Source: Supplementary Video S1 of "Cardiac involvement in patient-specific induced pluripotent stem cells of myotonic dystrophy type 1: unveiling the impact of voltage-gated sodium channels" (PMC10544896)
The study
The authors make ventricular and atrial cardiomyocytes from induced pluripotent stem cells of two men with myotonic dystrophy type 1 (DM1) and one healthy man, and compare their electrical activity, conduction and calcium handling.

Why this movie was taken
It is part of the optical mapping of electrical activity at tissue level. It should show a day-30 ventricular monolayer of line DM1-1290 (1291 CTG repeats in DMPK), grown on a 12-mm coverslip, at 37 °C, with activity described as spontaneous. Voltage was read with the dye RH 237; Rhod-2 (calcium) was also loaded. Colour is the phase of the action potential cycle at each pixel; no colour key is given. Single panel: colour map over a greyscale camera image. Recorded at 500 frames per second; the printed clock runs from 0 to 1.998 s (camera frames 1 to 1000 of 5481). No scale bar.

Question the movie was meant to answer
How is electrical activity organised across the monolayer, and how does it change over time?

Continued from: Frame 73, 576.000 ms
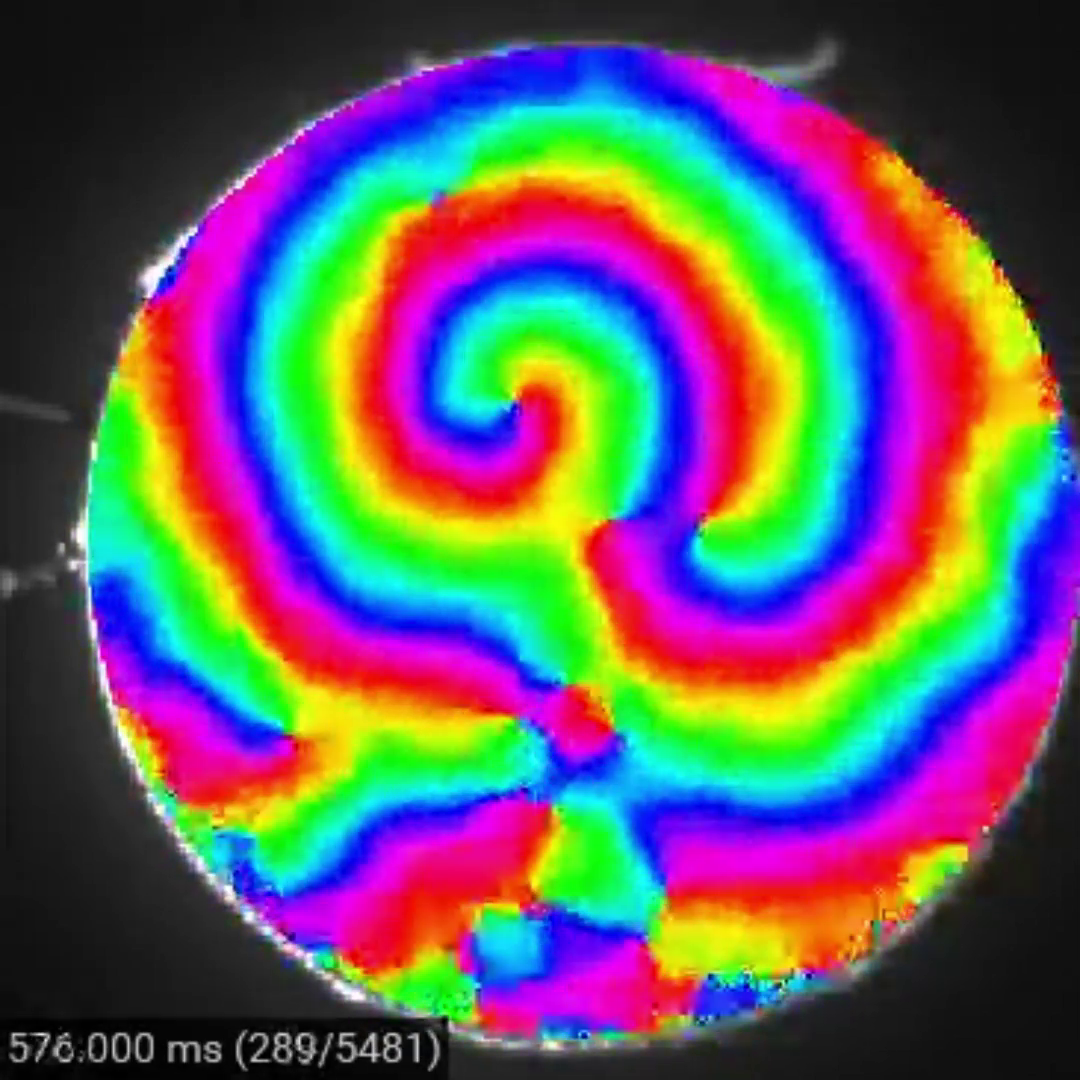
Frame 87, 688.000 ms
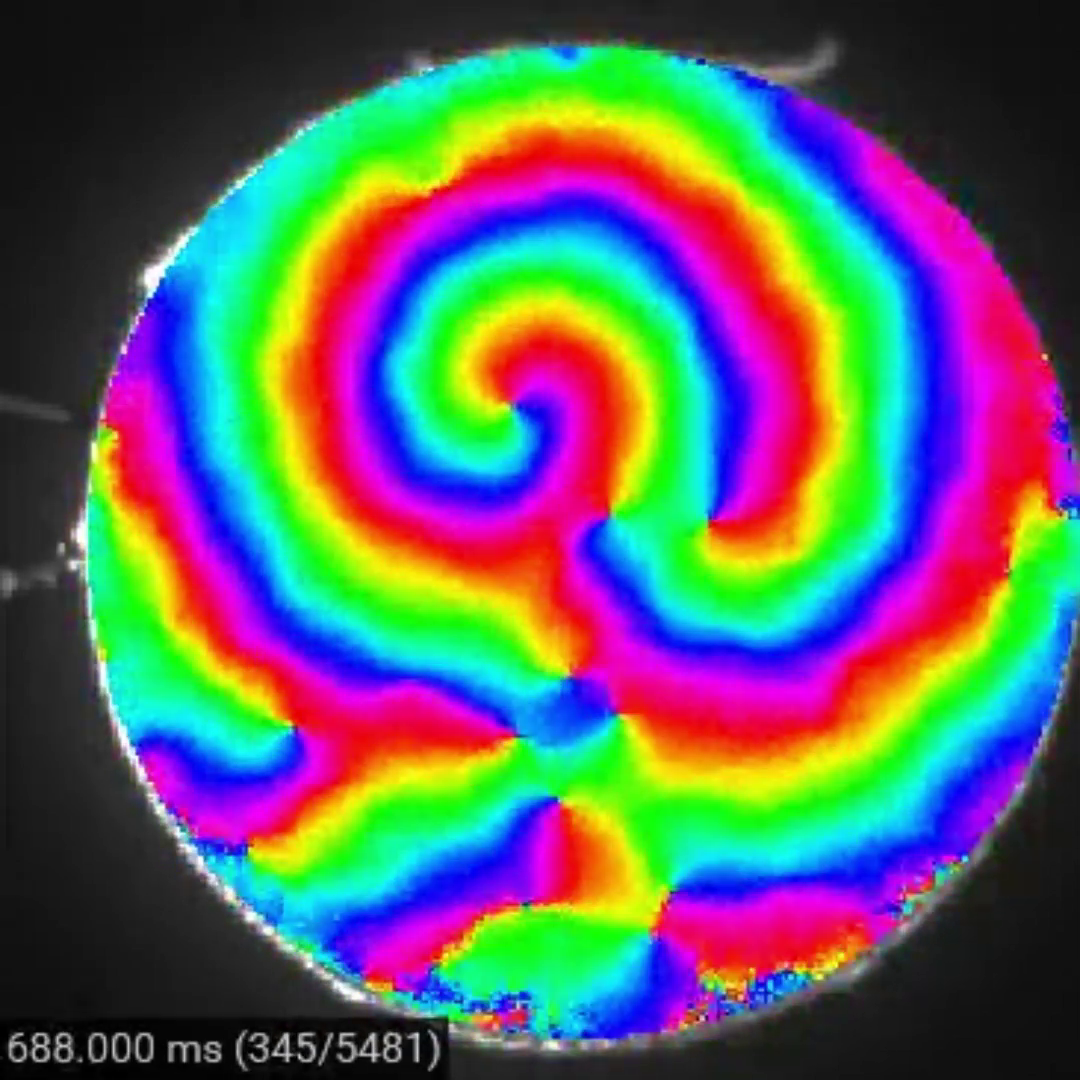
Re-entry continues at the same pace: the spiral has turned counterclockwise by slightly over a quarter around a fixed core, reaching about one and three-quarter turns. With several pivots coexisting and none yet displaced, no single circuit has taken over the sheet.

The front that passed between the clockwise breaks has split. The arm from the core now ends at the farther break, while a separate front circles the nearer one. Cells between them advance together without a lasting step, again favouring two pivots over one line of block.

The out-of-step cells advance gradually by about a third of a cycle and now blend with the front arriving from the left and the tissue beneath.

Below them, the patch I described as advancing within fixed borders now shows graded phase around two ends, one turning counterclockwise and the other clockwise. Both ends have stayed put since early in the recording and have each passed a full turn at the sheet's pace. This is probably a small figure-of-eight pair, with activity threading between its pivots, although the signal near the rim is weak.

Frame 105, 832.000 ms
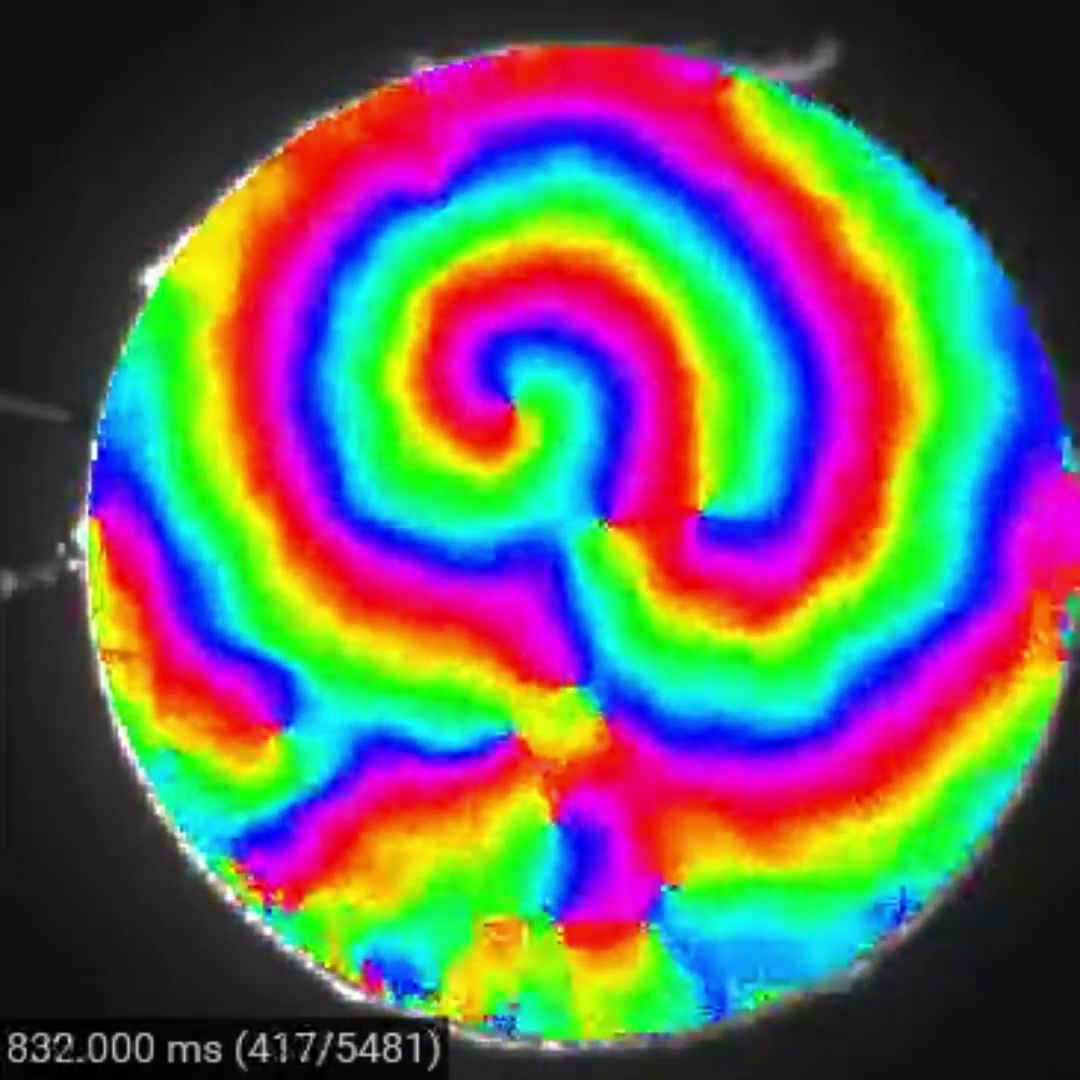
The same re-entrant cycle keeps repeating. The spiral has turned counterclockwise by nearly 0.4 of a turn around an unmoved core, bringing it past two turns in a little over 0.8 s, so one turn takes about 0.39 s. The arm from the core again ends at the nearer clockwise break, while the outer arm swings down beside that break and joins the front it had been circling. This is close to the arrangement seen at 462 ms, 370 ms earlier, and both clockwise breaks and the lower-left pivot have turned as many times as the spiral, so the pivots share one rhythm. Fronts also kink again at the poorly conducting spot above and left of the core.

The lower-left pivot has swapped arms with the main spiral. The out-of-step cells advance smoothly by about 0.4 of a cycle, keeping pace with the sheet despite their offset.

Below them, a front crosses the small patch from left to right between its two ends, supporting activity threading between opposite pivots. Tissue just beneath advances less and breaks into irregular phases, through delayed activation or weak signal.

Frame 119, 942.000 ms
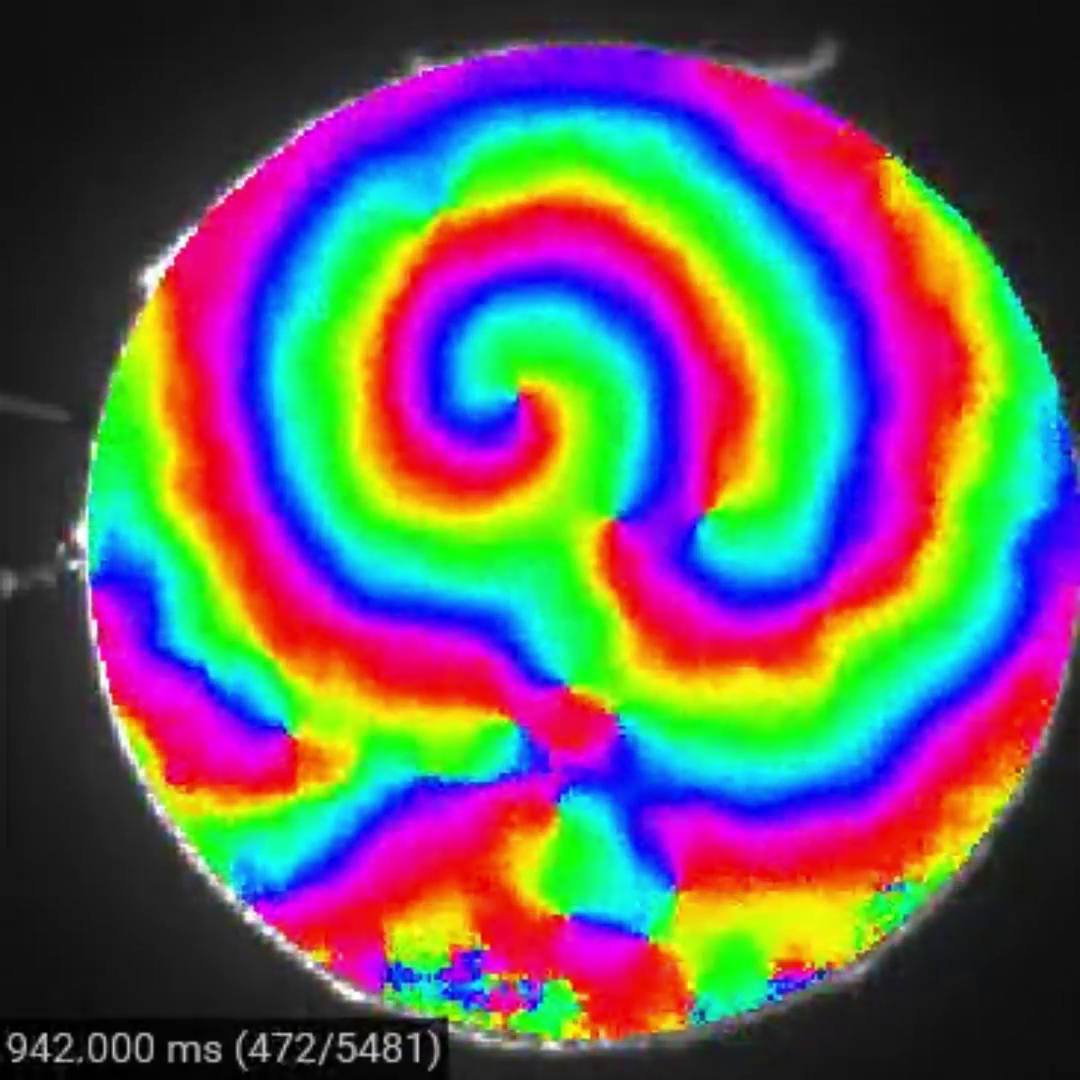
Re-entry repeats its sequence: the spiral has turned counterclockwise by slightly over a quarter, with almost no drift of the core. The inner front reaches the nearer clockwise break and is starting through the gap toward the farther one, close to the stage noted at 576 ms. The return of a second stage after roughly one 0.39 s cycle strengthens the case for pivots locked to one rhythm.

The front that ran beside the out-of-step cells has broken at them, with one part held at their upper edge and the other continuing to the right. These cells advance about a quarter of a cycle, slightly less than the sheet. They briefly blend with tissue beneath, then the surroundings move ahead and phase steps return. Slow recovery or a blurred signal could make them lag slightly within a cycle.

In the small patch below, the front finishes crossing rightward and merges with the main front, as expected if activity leaves between the opposite pivots. Both of those pivots have now turned more than twice, so this is sustained local re-entry if the weak signal can be trusted.

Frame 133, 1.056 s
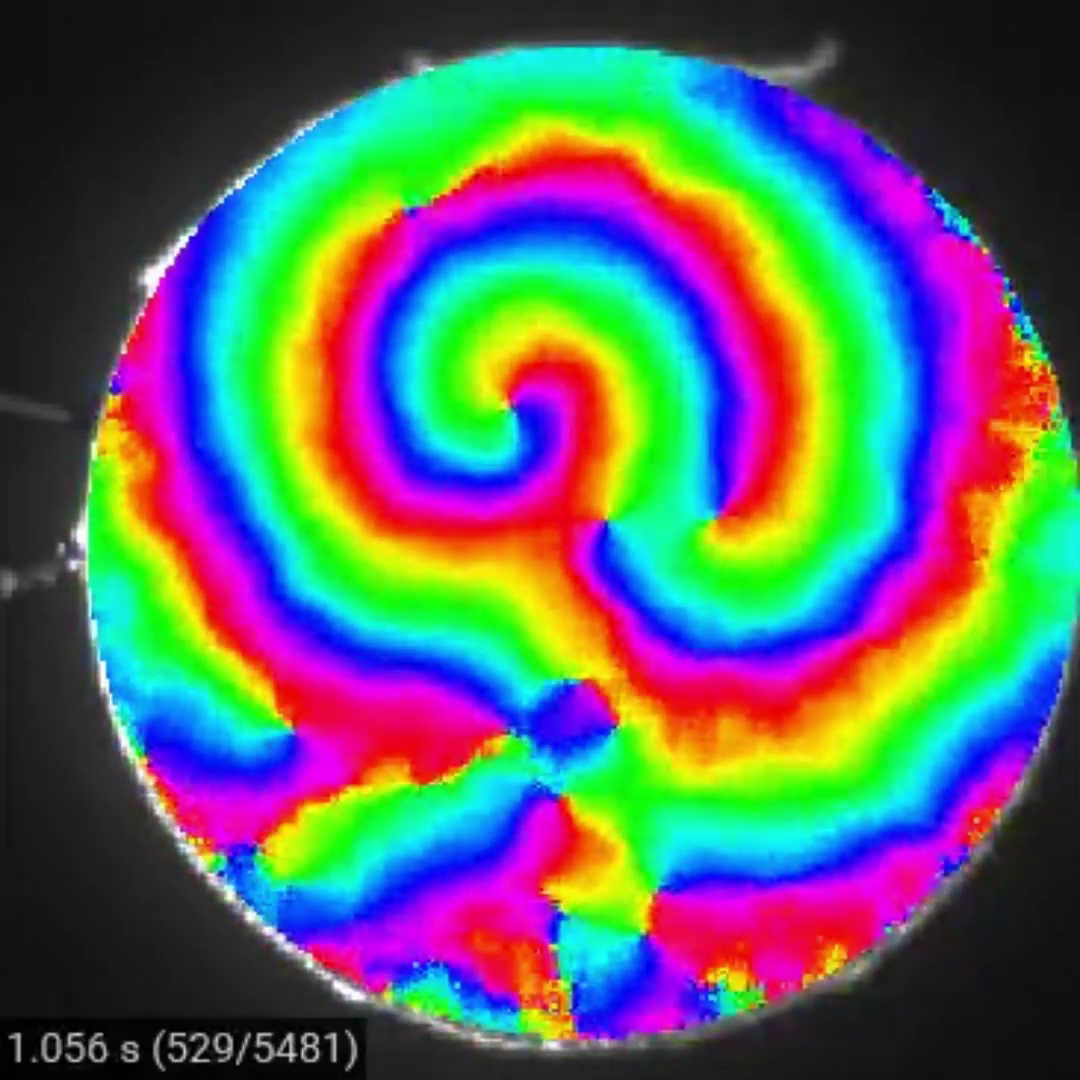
Above and left of the core, the passing front breaks: from about 0.98 s it is split at the slow cells, leaving two opposite ends roughly 0.3–0.7 mm apart if the disc is 12 mm wide, with a sharp phase step between them. The cells just beyond the step are held back, so conduction probably fails there this time instead of only slowing, while the front advances on both sides.

The main spiral is unaffected. It has turned counterclockwise by slightly under a third, past two and a half turns, with almost no drift of its core. The inner front has crossed the gap to the farther clockwise break while a separate front leaves the nearer one, close to the stage noted at 688 ms. A cycle near 0.39 s fires cells about 150 times a minute, faster than these monolayers usually beat spontaneously in other work, so re-entry probably overrides any slower pacemaker cells.

The out-of-step cells slow between about 20 and 40 ms into the interval, then advance, gaining nearly a quarter cycle and meeting the front from the left. In the small lower patch, another front enters from the left, again fitting passage between opposite pivots.

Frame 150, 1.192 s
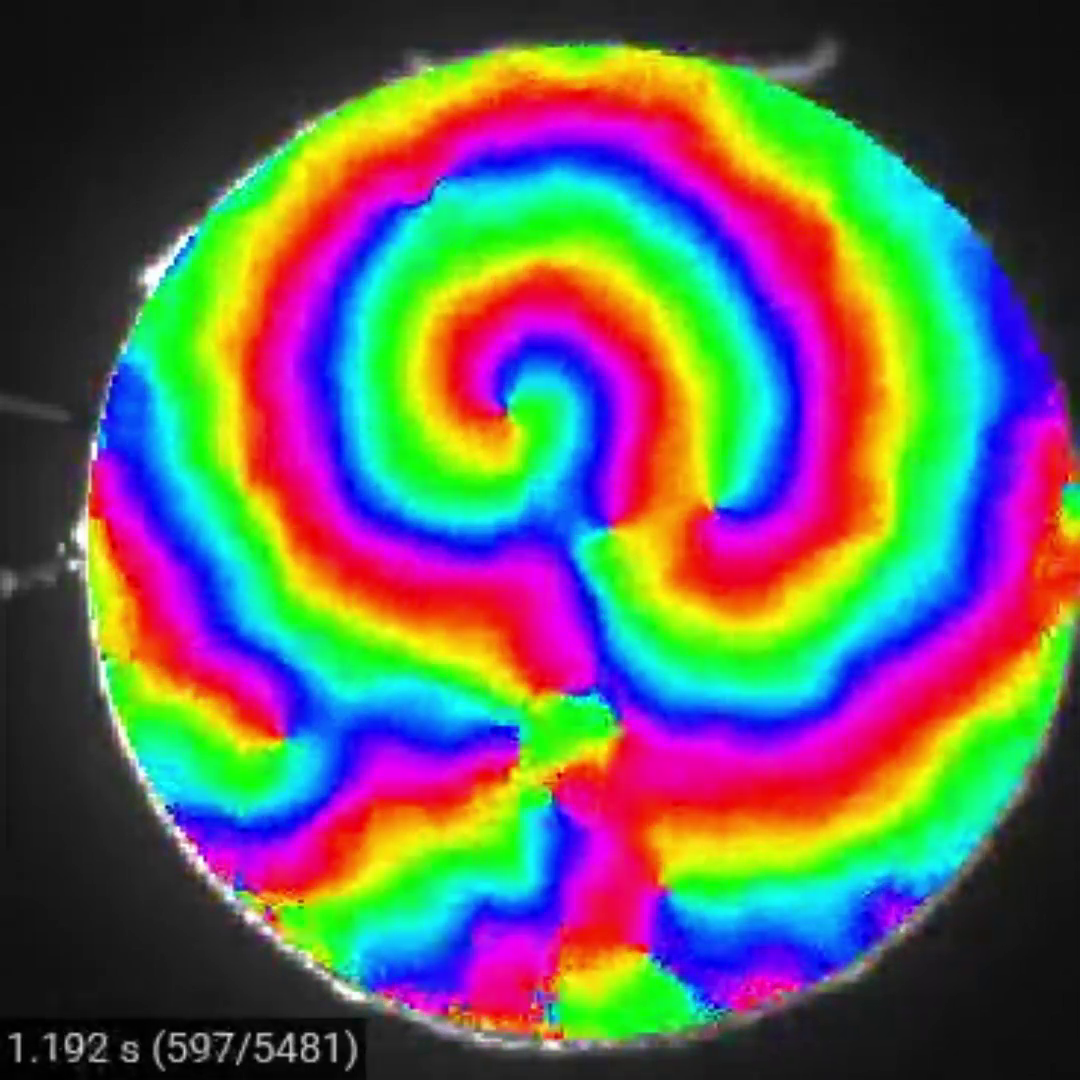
Re-entry has carried the sheet past three turns: the spiral has rotated counterclockwise by slightly over a third around an unmoved core. The core's arm again ends at the nearer clockwise break, while the outer arm runs down beside it into the front circling that break, close to the stage of 462 and 832 ms, so the shared cycle near 0.39 s is stable. The lower-left pivot has also met an arm of the main spiral again.

Above and left of the core, the front stays broken until about 1.18 s, then rejoins across the slow cells, leaving a steep step by the end of the interval. The break therefore lasted roughly 0.2 s, about half a cycle. Its two ends vanished before either could complete a turn, probably because the cells between them recovered or were excited late from both sides.

A front crosses the small lower patch from left to right, sharing the rhythm of the sheet. The out-of-step cells advance by slightly over 0.4 of a cycle, regaining what they had lost, yet phase steps still surround them. The crowded border to their left loosened late in this interval, so slow conduction there is probably intermittent.

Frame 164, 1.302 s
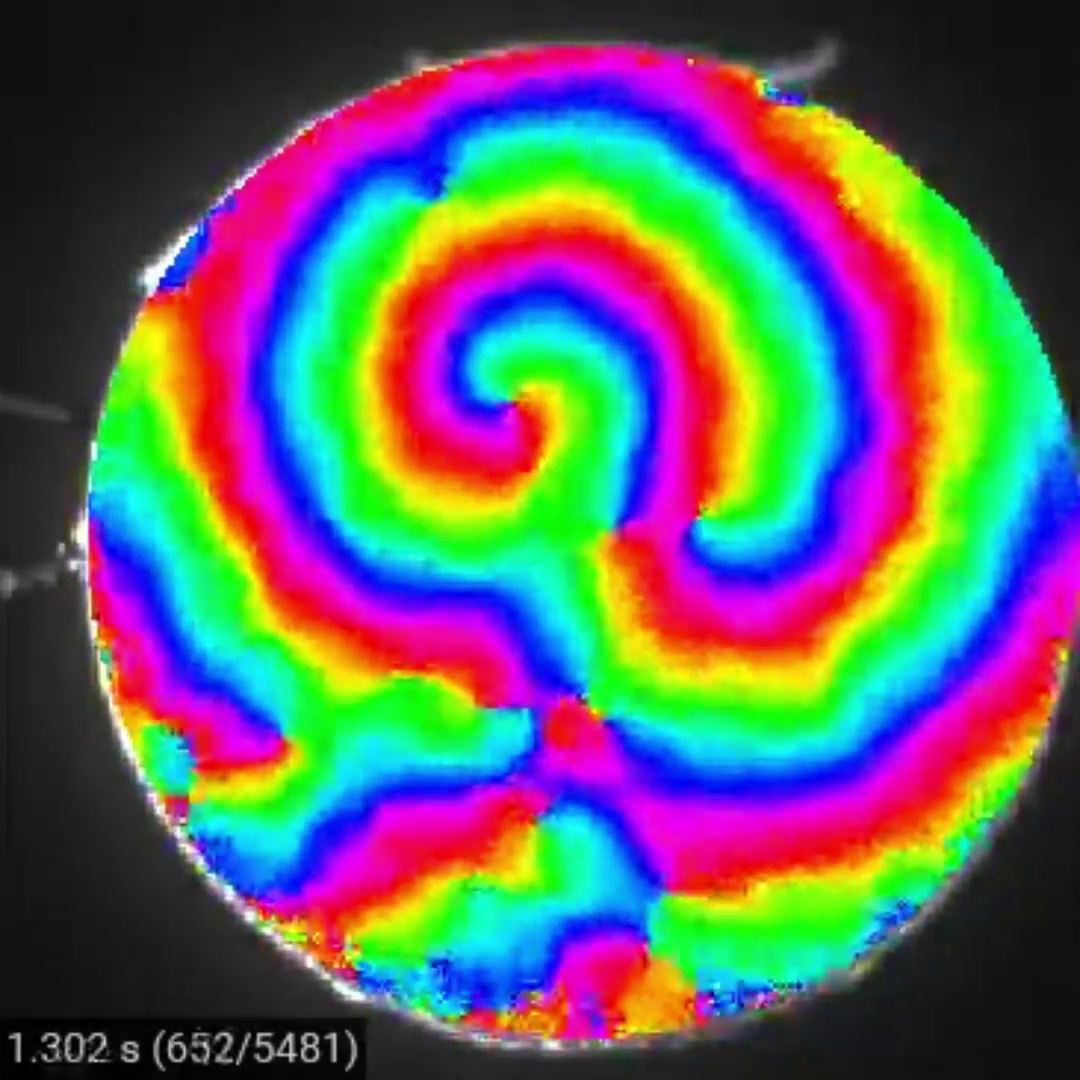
Re-entry passes about three and a third turns, the spiral rotating counterclockwise by just under a third around an unmoved core. The inner front reaches the nearer clockwise break and begins entering the gap, close to the stage of 576 and 942 ms, so the shared cycle near 0.39 s still holds. The lower-left pivot has again separated from the main arm.

The front beside the out-of-step cells breaks at them again, as one cycle earlier: one part stops at their upper edge, the other continues rightward. These cells gain over a third of a cycle, slightly more than the sheet, briefly match the tissue beneath and then fall behind it. Failure at the same place in successive cycles suggests a fixed local weakness, perhaps slow recovery or poor coupling, though phase cannot separate these.

Phases crowd again along the border to their left, so its loosening was probably part of the cycle. In the small lower patch, the front again exits rightward into the main front.

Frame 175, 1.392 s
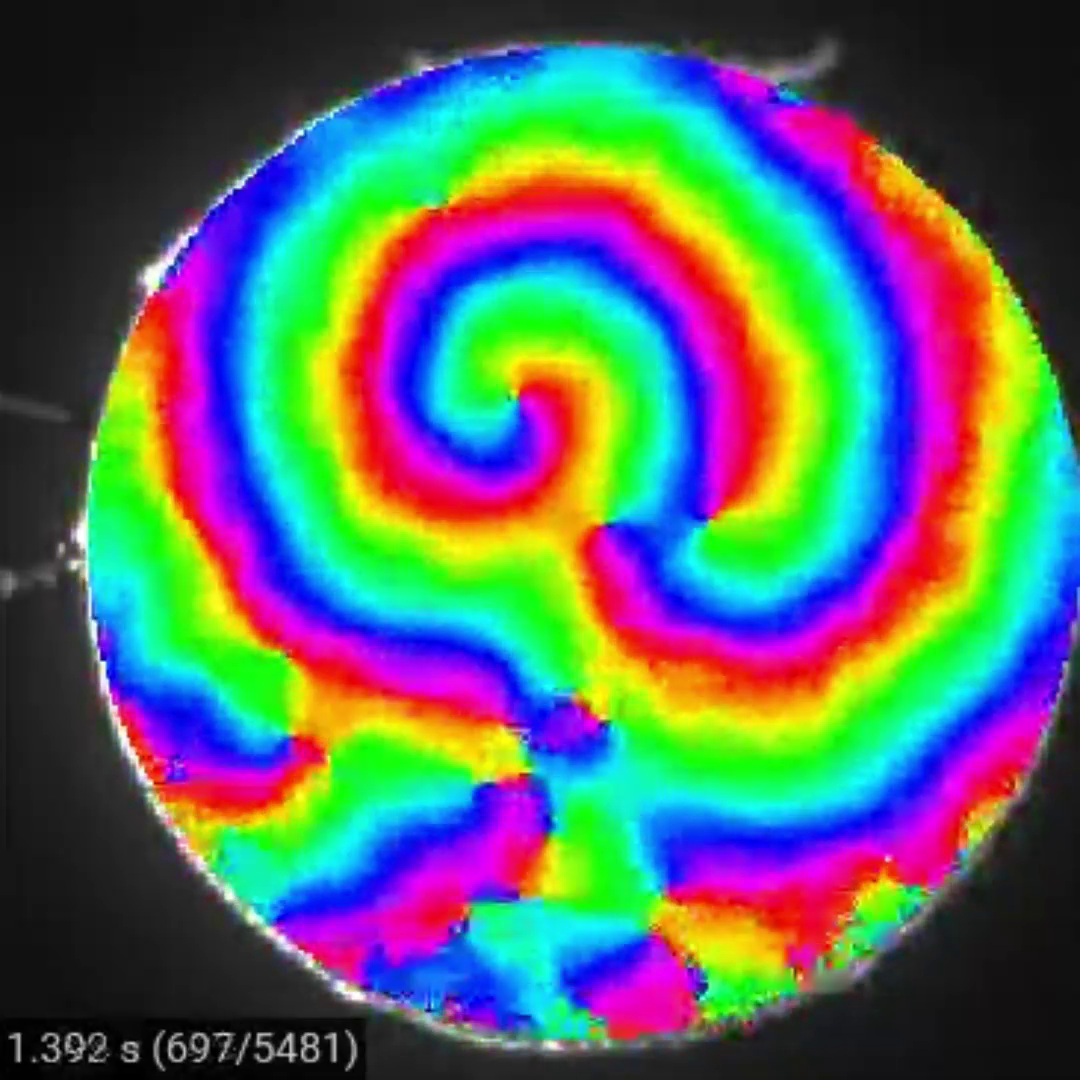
Re-entry continues to pace the sheet. The spiral has turned counterclockwise by nearly a quarter, past three and a half turns, with its core almost unmoved. The inner front now spans the gap between the two clockwise breaks, whose cells advance together. To sustain this rhythm, cells along its path must fire and recover within about 0.39 s, so their action potentials are probably short.

The out-of-step cells hold nearly one phase for about 55 ms, then advance as the front from the left reaches them, gaining only about an eighth of a cycle and losing the lead they had gained. A weaker slowing occurred near this stage one cycle earlier. They may be waiting for delayed input or recovering slowly, though a blurred signal could look similar.

The tissue to their left catches up, softening the abrupt phase step there. Beneath them, the front that had joined the main front breaks away from it, and its left part begins entering the small patch, much as at 1.056 s. This again fits passage between opposite pivots.

